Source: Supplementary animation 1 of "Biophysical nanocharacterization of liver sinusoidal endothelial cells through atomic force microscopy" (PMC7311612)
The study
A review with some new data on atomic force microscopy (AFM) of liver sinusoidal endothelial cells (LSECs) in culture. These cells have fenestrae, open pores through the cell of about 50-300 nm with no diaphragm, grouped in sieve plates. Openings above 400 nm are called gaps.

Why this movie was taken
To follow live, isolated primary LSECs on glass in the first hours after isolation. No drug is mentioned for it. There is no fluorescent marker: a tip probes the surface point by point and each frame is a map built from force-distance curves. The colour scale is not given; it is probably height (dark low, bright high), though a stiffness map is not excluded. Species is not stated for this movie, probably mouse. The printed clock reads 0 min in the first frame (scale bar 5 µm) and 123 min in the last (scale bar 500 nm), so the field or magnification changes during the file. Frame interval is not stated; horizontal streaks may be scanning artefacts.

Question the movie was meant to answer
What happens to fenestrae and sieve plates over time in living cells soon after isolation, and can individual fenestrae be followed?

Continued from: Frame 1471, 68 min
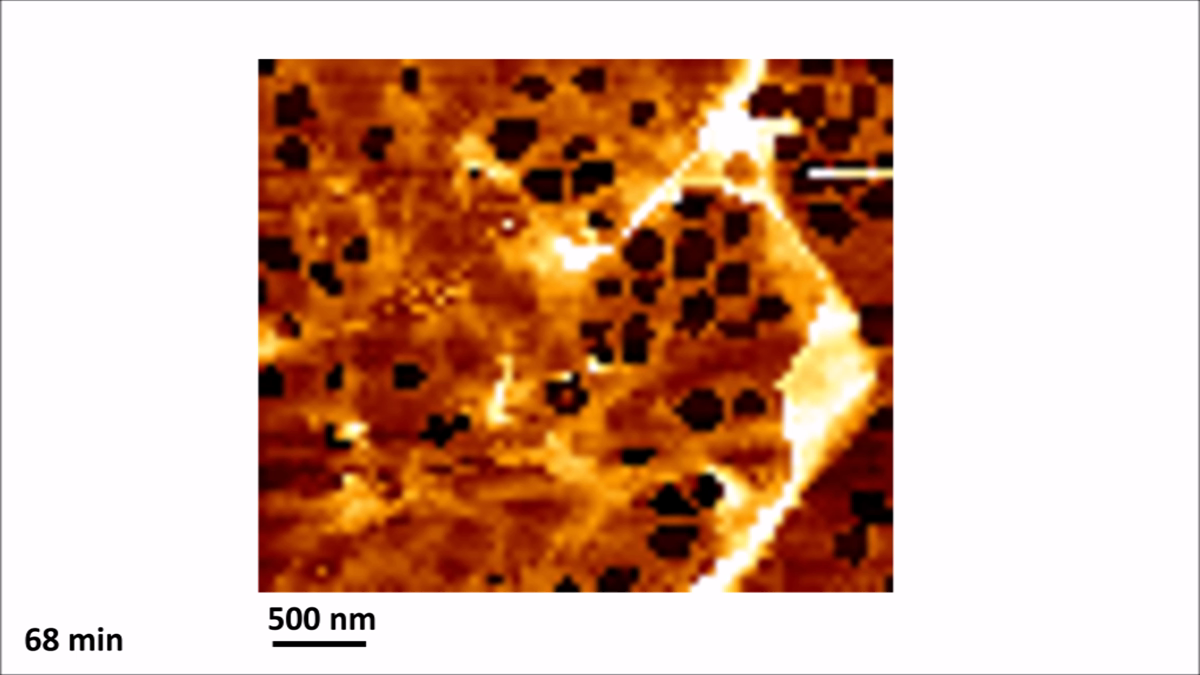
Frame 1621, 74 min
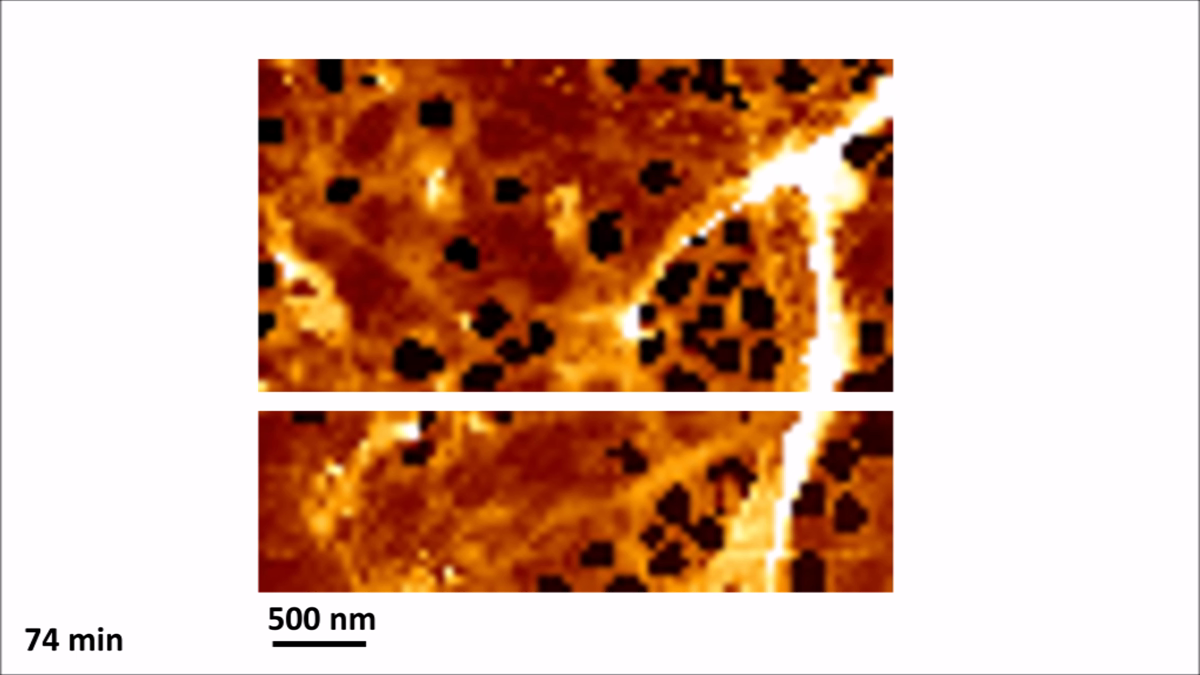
The junction of cell margin, flap and strand is re-tensioned. The strand lies nearly flat at 69-70 min, about 10 degrees from the scan line, then steepens to about 40 degrees by 74 min as its tip moves roughly 0.7 µm. The junction itself shifts by about 0.4 µm, so part of this is the whole edge moving, or drift, and the rest is a true swing. The upper margin swings the opposite way until it aligns with the strand at 72-73 min, and the cord's bow straightens by about 0.2 µm, probably as actomyosin pull is redistributed between the arms.

Fenestrae lie on both sides of the swinging strand at 70-73 min, so I would no longer call it a plate boundary; it is more likely a fibre or fold lying over the sheet. By 74 min the plate is a compact cluster between strand and cord.

The crescent-shaped, partly floored pore beside the lower cord is still there at 69, 70 and 74 min, close to its earlier position, which extends its life to about 16 min. A shallow-floored opening in the flap can be followed from 68 to 72 min, then is lost as the flap changes shape, suggesting closure or covering. The lower-left cytoplasm stays pore-poor even where smooth, so debris alone can't explain its loss of fenestrae. The blank band at 74 min is missing scan data.

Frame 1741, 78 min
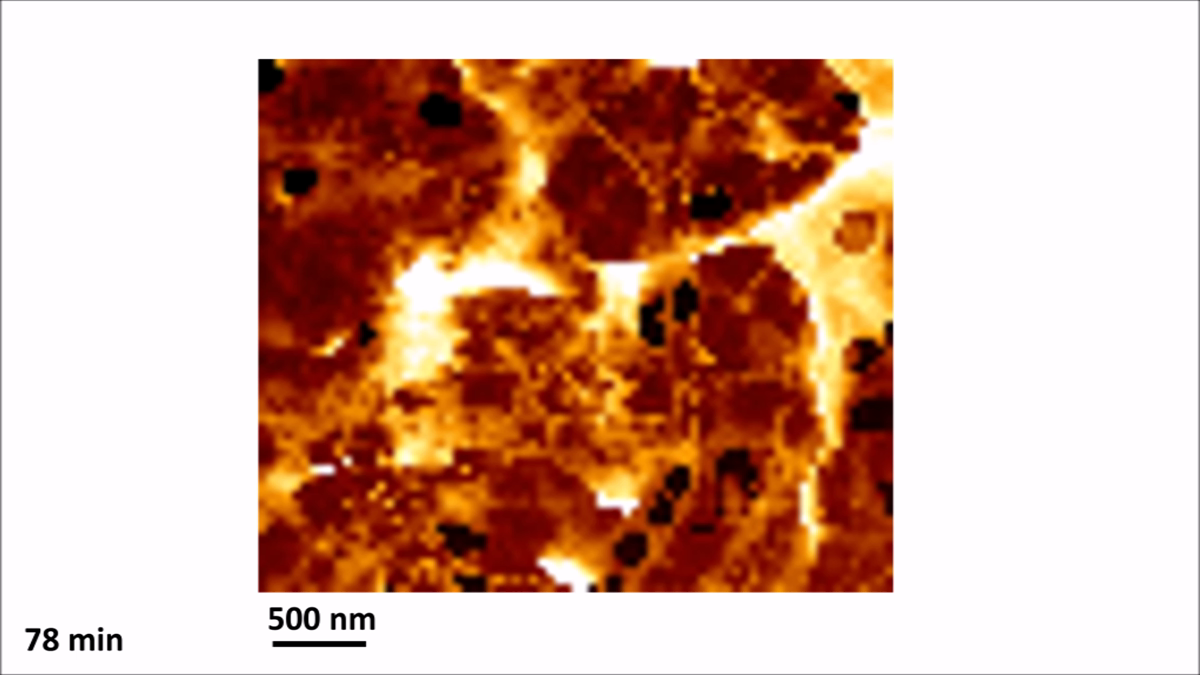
The fenestrated sheet abruptly loses a large share of its visible pores while its surface thickens into ridges. At 75-76 min fenestrae still fill the plate beside the cord and extend in a broad band to its left, reaching some cytoplasm I had called pore-poor, so that loss was only temporary. The plate then thins out at 77 min, and by 78 min only two pores lie just under the strand. Across the field, openings fall from about 45 to fewer than 30 and the open area halves, from about 12 to 6%. Survivors remain deep, so a blunted tip or rescaled map is unlikely to explain everything. Rapid closure, perhaps from a contractile surge, is plausible, but membrane spreading over the pores could look the same.

The strand shortens to a spur at 75-77 min, then reappears as a thin arc about 0.9 µm long, facing a new branched ridge, while the upper flap broadens. The crescent-shaped pore beside the lower cord survives all this: it recurs at 75, 76 and 78 min with the same partly covered opening, within about 150 nm of where it lay at 58 min. One fenestra-sized opening has thus probably lasted about 20 min, matching the lifespan reported for fenestrae in live AFM (PMC8473804).

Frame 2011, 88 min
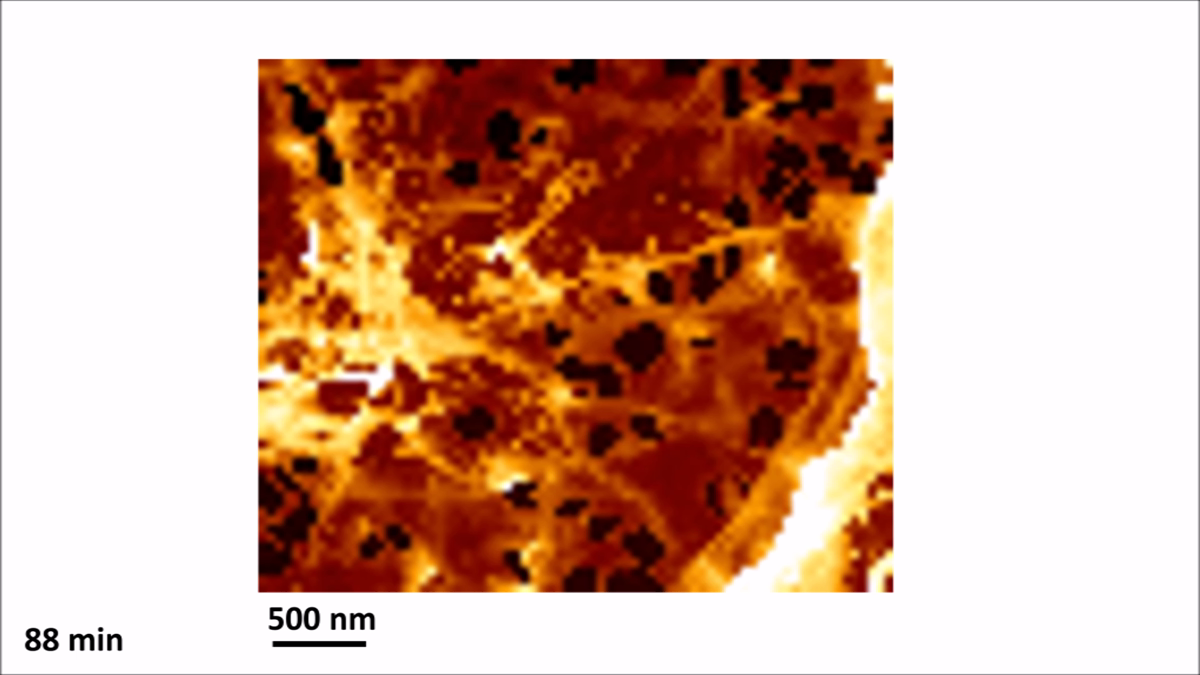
The fenestrated sheet stays depleted of pores for about ten minutes before it refills. About 30 openings remain at 79-82 min, including a loose plate beside the lower cord at 79 min, but the loss then deepens: only about 18 remain at 84 min and 14 at 85 min, less than a third of the number at 75 min. Fenestrae then return quickly, to about 30 in the lower plate at 86 min and 45 across most of the sheet at 88 min, many 140-200 nm wide. The sheet can therefore nearly lose its visible porosity and rebuild most of it within minutes, so this was not lasting defenestration. Pores may be closing and reopening, but ridges moving over and off existing ones, or cytoplasmic flow, would look similar, especially as raised patches come and go between maps.

The margin changes more steadily. Its angular flap withdraws by about 0.5 µm and, apart from brief returns to an angular form at 83-84 min, becomes a broad, smooth arc, with some drift possible. Parallel strands just inside it at 88 min, probably peripheral actin cables, suggest a thickened edge under tension. A thin strand reaches the margin again, with fenestrae on both sides. The crescent-shaped pore I was following is no longer recognisable from 79 min: a round pore lies near its site at 79 min, so it may have changed form or been replaced.

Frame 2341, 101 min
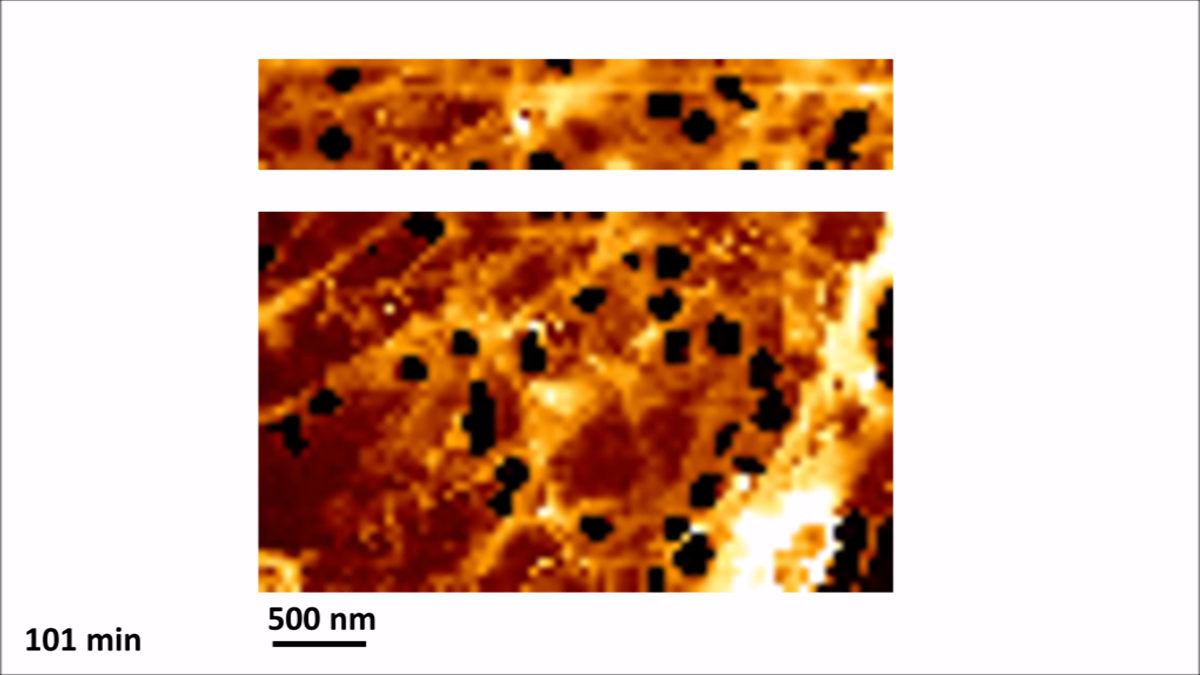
The cells keep regrouping their fenestrae without losing them. By 90 min the pores gather into two compact, rounded plates; they spread out at 92 min, then collect around low, pore-free patches at 94-96 min. The sheet looks sparser at 98 min, but by 101 min pores, mostly 150-200 nm, ring a smooth domain beside the margin and follow oblique strands farther away. Pores again sit in slightly raised, meshed cytoplasm while the lowest, smoothest areas stay empty, supporting a cytoskeletal scaffold, not thinness alone, as what organises them. Cytoplasmic flow or pore turnover could drive the regrouping. One opening about 400 nm long is probably two neighbouring pores fused or poorly resolved.

The margin retreats sharply by 90 min, so its smooth arc was short-lived. It straightens by 96 min, and at 101 min lies farther inward as an irregular, partly hollow flap, exposing deep openings on its far side. Drift may contribute, and missing scan lines prevent a full pore count. Individual pores remain unmatched.

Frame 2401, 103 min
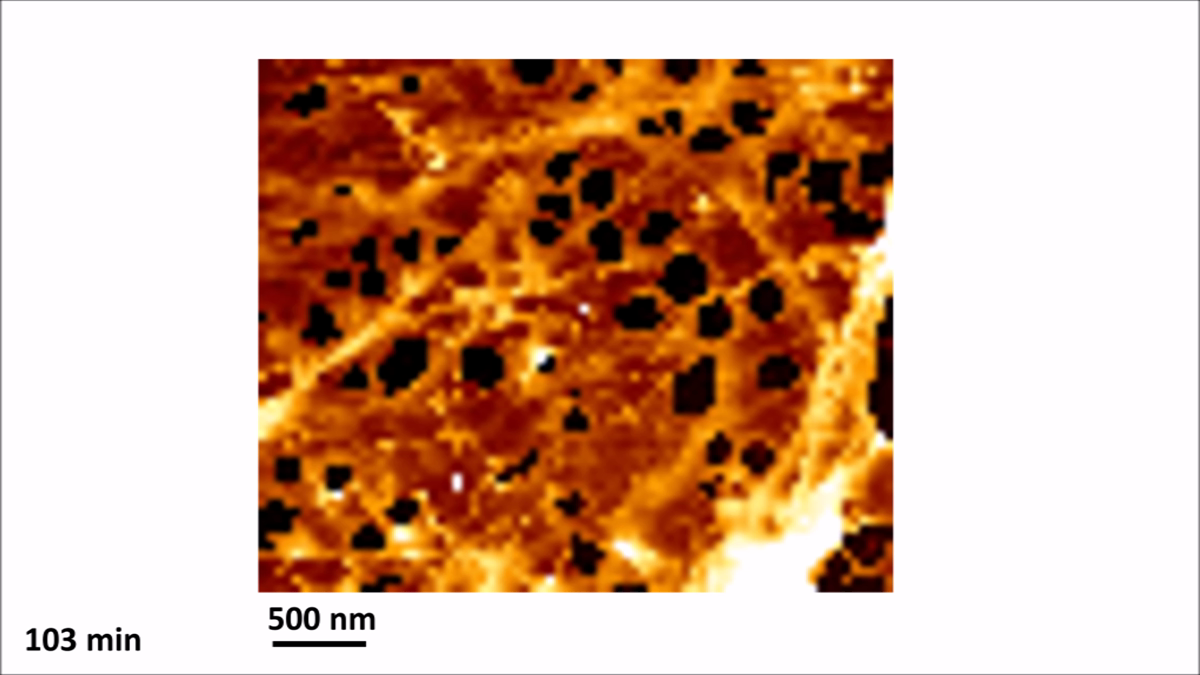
The fenestrated sheet moves into a pore-rich phase, and neighbouring fenestrae can again be matched between maps. The low, nearly pore-free cytoplasm at lower left gains openings by 102 min, and by 103 min about fifty pores spread across the sheet, several 250-300 nm across. The smooth domain ringed by pores at 101 min has lost its outline, so it was another temporary exclusion zone.

Sixteen of about 45 pores keep their relative positions from 102 to 103 min, against about four by chance. Among them, four fenestrae inside the margin keep roughly the same arrangement, mostly within 100 nm of their positions. The two nearest the margin seem to enlarge, from about 115 to 200 nm and from 205 to 275 nm in equivalent diameter, the best evidence yet for dilation of individual pores. Local relaxation of actomyosin could widen them, though neighbouring pores may have fused or been exchanged.

A raised patch beside this group at 102 min has largely gone by 103 min, so uncovering could explain some new openings. The margin's hollow flap fills in, while its upper part briefly broadens, then narrows again.

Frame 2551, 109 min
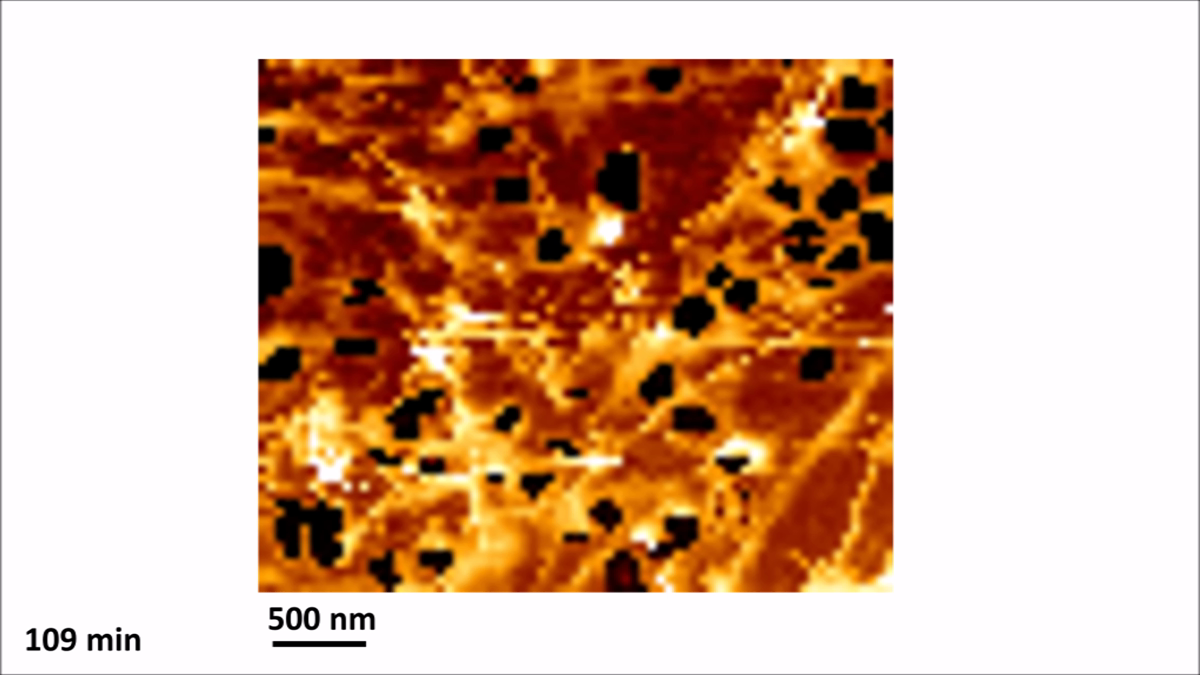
The cell margin thins and flattens while the fenestrae redistribute away from the centre of the sheet. The thick cord briefly becomes a solid flap at 104 min, then loses its bulk over the next two minutes. By 109 min mainly thin oblique strands remain, with low, nearly pore-free cytoplasm between them. Spreading or retraction could do this, and the strands are probably actin bundles. Drift may have carried part of the margin, with its far-side openings, out of the field.

The central plate breaks up by about 105 min. At 109 min a smooth, pore-poor domain lies above its former position, beside a meshed plate of fenestrae with a sharp oblique boundary, again suggesting cytoskeletal control. The branched raised mass at 105 min is gone a minute later, so it was probably a transient fold or loose material.

The four-pore pattern is lost by 104 min, leaving my dilation claim unconfirmed. A large opening recurring inside the margin from 105 to 109 min may be one pore, but its shape and neighbours change.

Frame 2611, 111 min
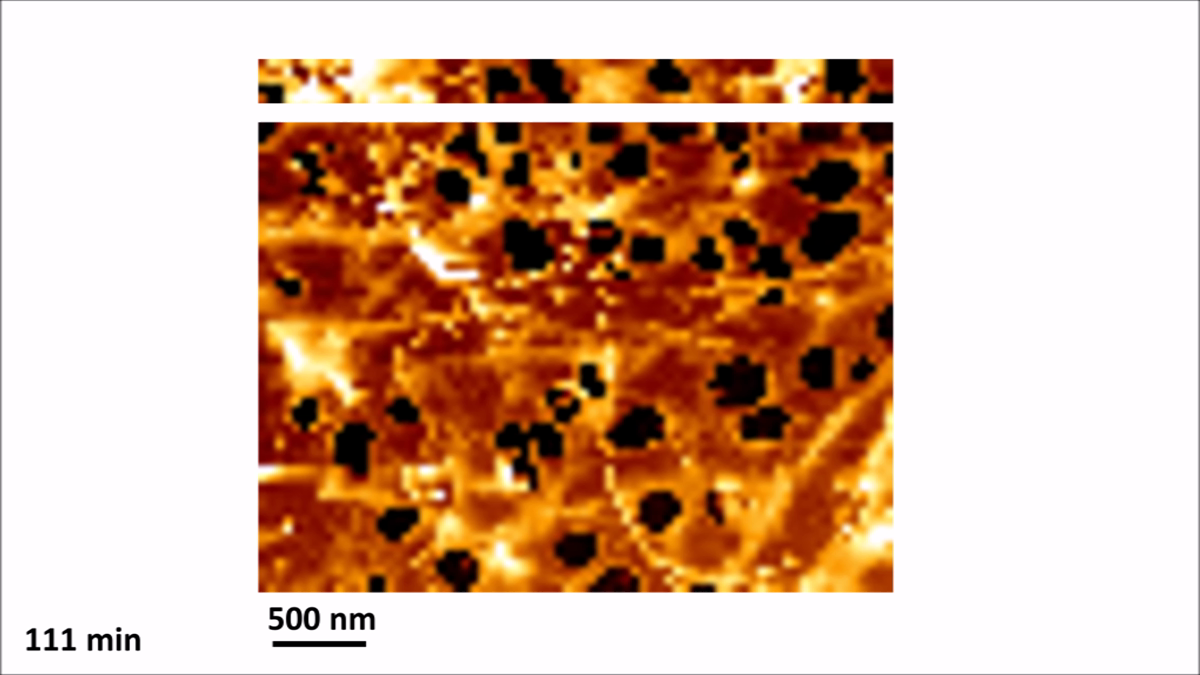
The cells move their fenestrae into new plates within two minutes while part of the cytoskeleton holds still. At 110 min the meshed plate and its oblique boundary are still recognisable, but the smooth domain beside it shrinks as pores gather there, and another smooth, pore-free domain about 0.8 µm across lies farther from the margin. By 111 min both domains and that boundary have gone. Fenestrae instead form a band across the upper sheet and looser groups below, separated by a streaked belt with few pores.

The oblique strands near the margin stay within about 100-150 nm throughout. Whole-field drift is therefore too small to explain the rearrangement, so local flow, remodelling or pore turnover is more likely. These strands are probably anchored actin bundles, and the mesh organising the plates is more changeable.

A minority of pores hold their place: from 110 to 111 min about 14 of 42 recur after a small common shift, against about four by chance, so the new pattern mixes persisting pores with moved or new ones. Pores are mostly 145-230 nm wide, with several near 300 nm; enlargement can't be separated from fusion. Missing scan lines interrupt the upper band.

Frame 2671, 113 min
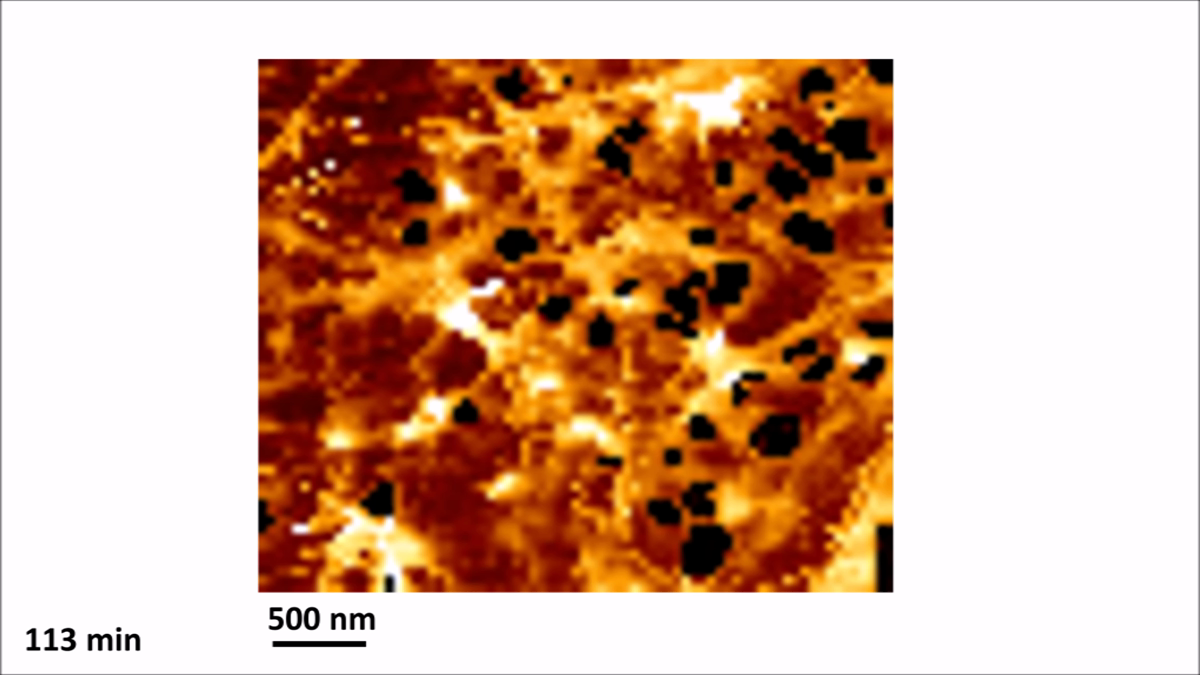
The fenestrated sheet keeps crowding its open pores toward the margin while the far side loses them. By 112 min a dense plate forms inside the margin, its largest opening about 350 nm long; by 113 min about 30 of 41 fenestrae lie on that side, up from half, and the low cytoplasm opposite, still porous a minute earlier, holds only a few.

Between them, raised mesh now surrounds round, shallow depressions. These are probably closed or incompletely open pores; live AFM elsewhere has shown cytoskeletal rings around both open and membrane-filled fenestrae (PMC5554186).

Three openings away from the margin keep their arrangement from 112 to 113 min, within about 45-75 nm. Two shrink, from roughly 180 and 265 nm to 145 and 200 nm, and a neighbour may have become a shallow depression. This could be constriction of individual fenestrae, perhaps by actomyosin, but across the whole field few more pores match between these maps than chance predicts, so exchange of pores remains possible.

The margin strands I called anchored are no longer a distinct pair, so their stability was brief.

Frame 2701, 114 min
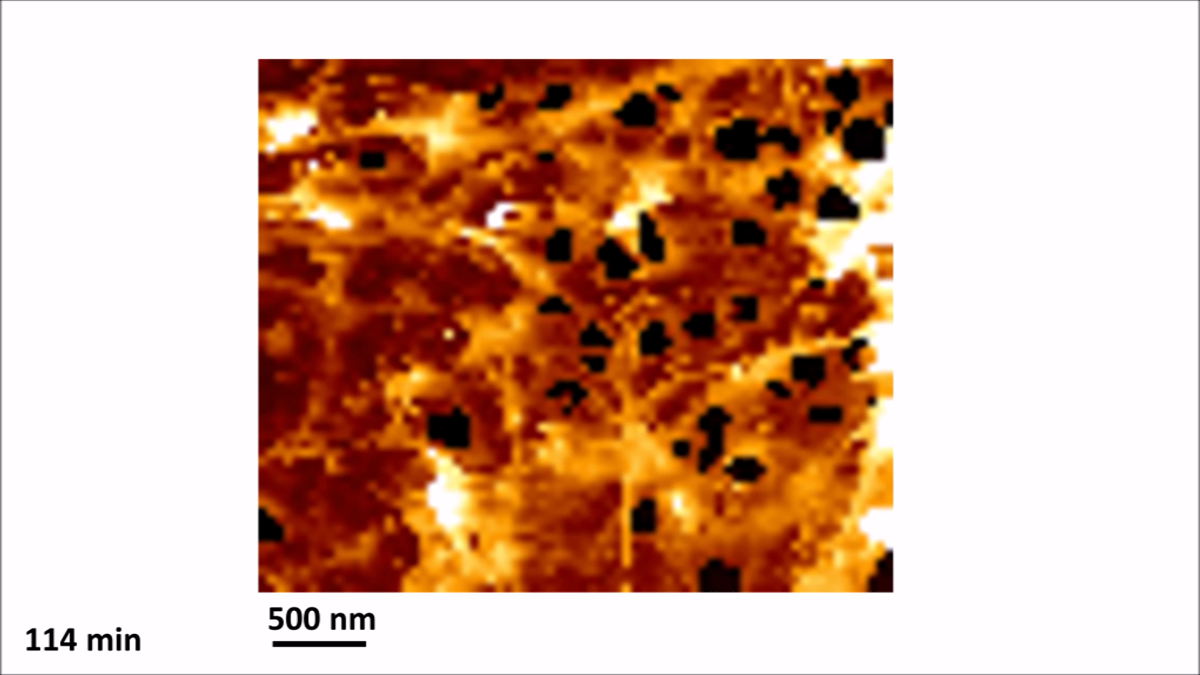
The fenestrated sheet changes the layout of its pores within a minute but not their overall balance: about 38 remain open, and nearly three quarters still lie in the half nearer the margin, as at 113 min. About a dozen spaced fenestrae, mostly 130-200 nm, now occupy the middle, where the raised mesh with shallow depressions has largely broken up. Some depressions may have opened, but none can be matched to a new pore. The low cytoplasm away from the margin stays almost pore-poor.

Two neighbouring central pores may persist, within about 50 nm of their positions and slightly smaller, but so few pores match between these two maps that this could be coincidence. Constriction is therefore not established.

Farther from the margin, a roughly 220 nm opening now adjoins a tall ridge. A nearby smaller pore may have dilated, or a pore and its raised mass may have moved together by about 0.5 µm.

The margin itself is thick again along much of its length, probably as its edge ruffles or contracts, though re-entry into the field is possible.

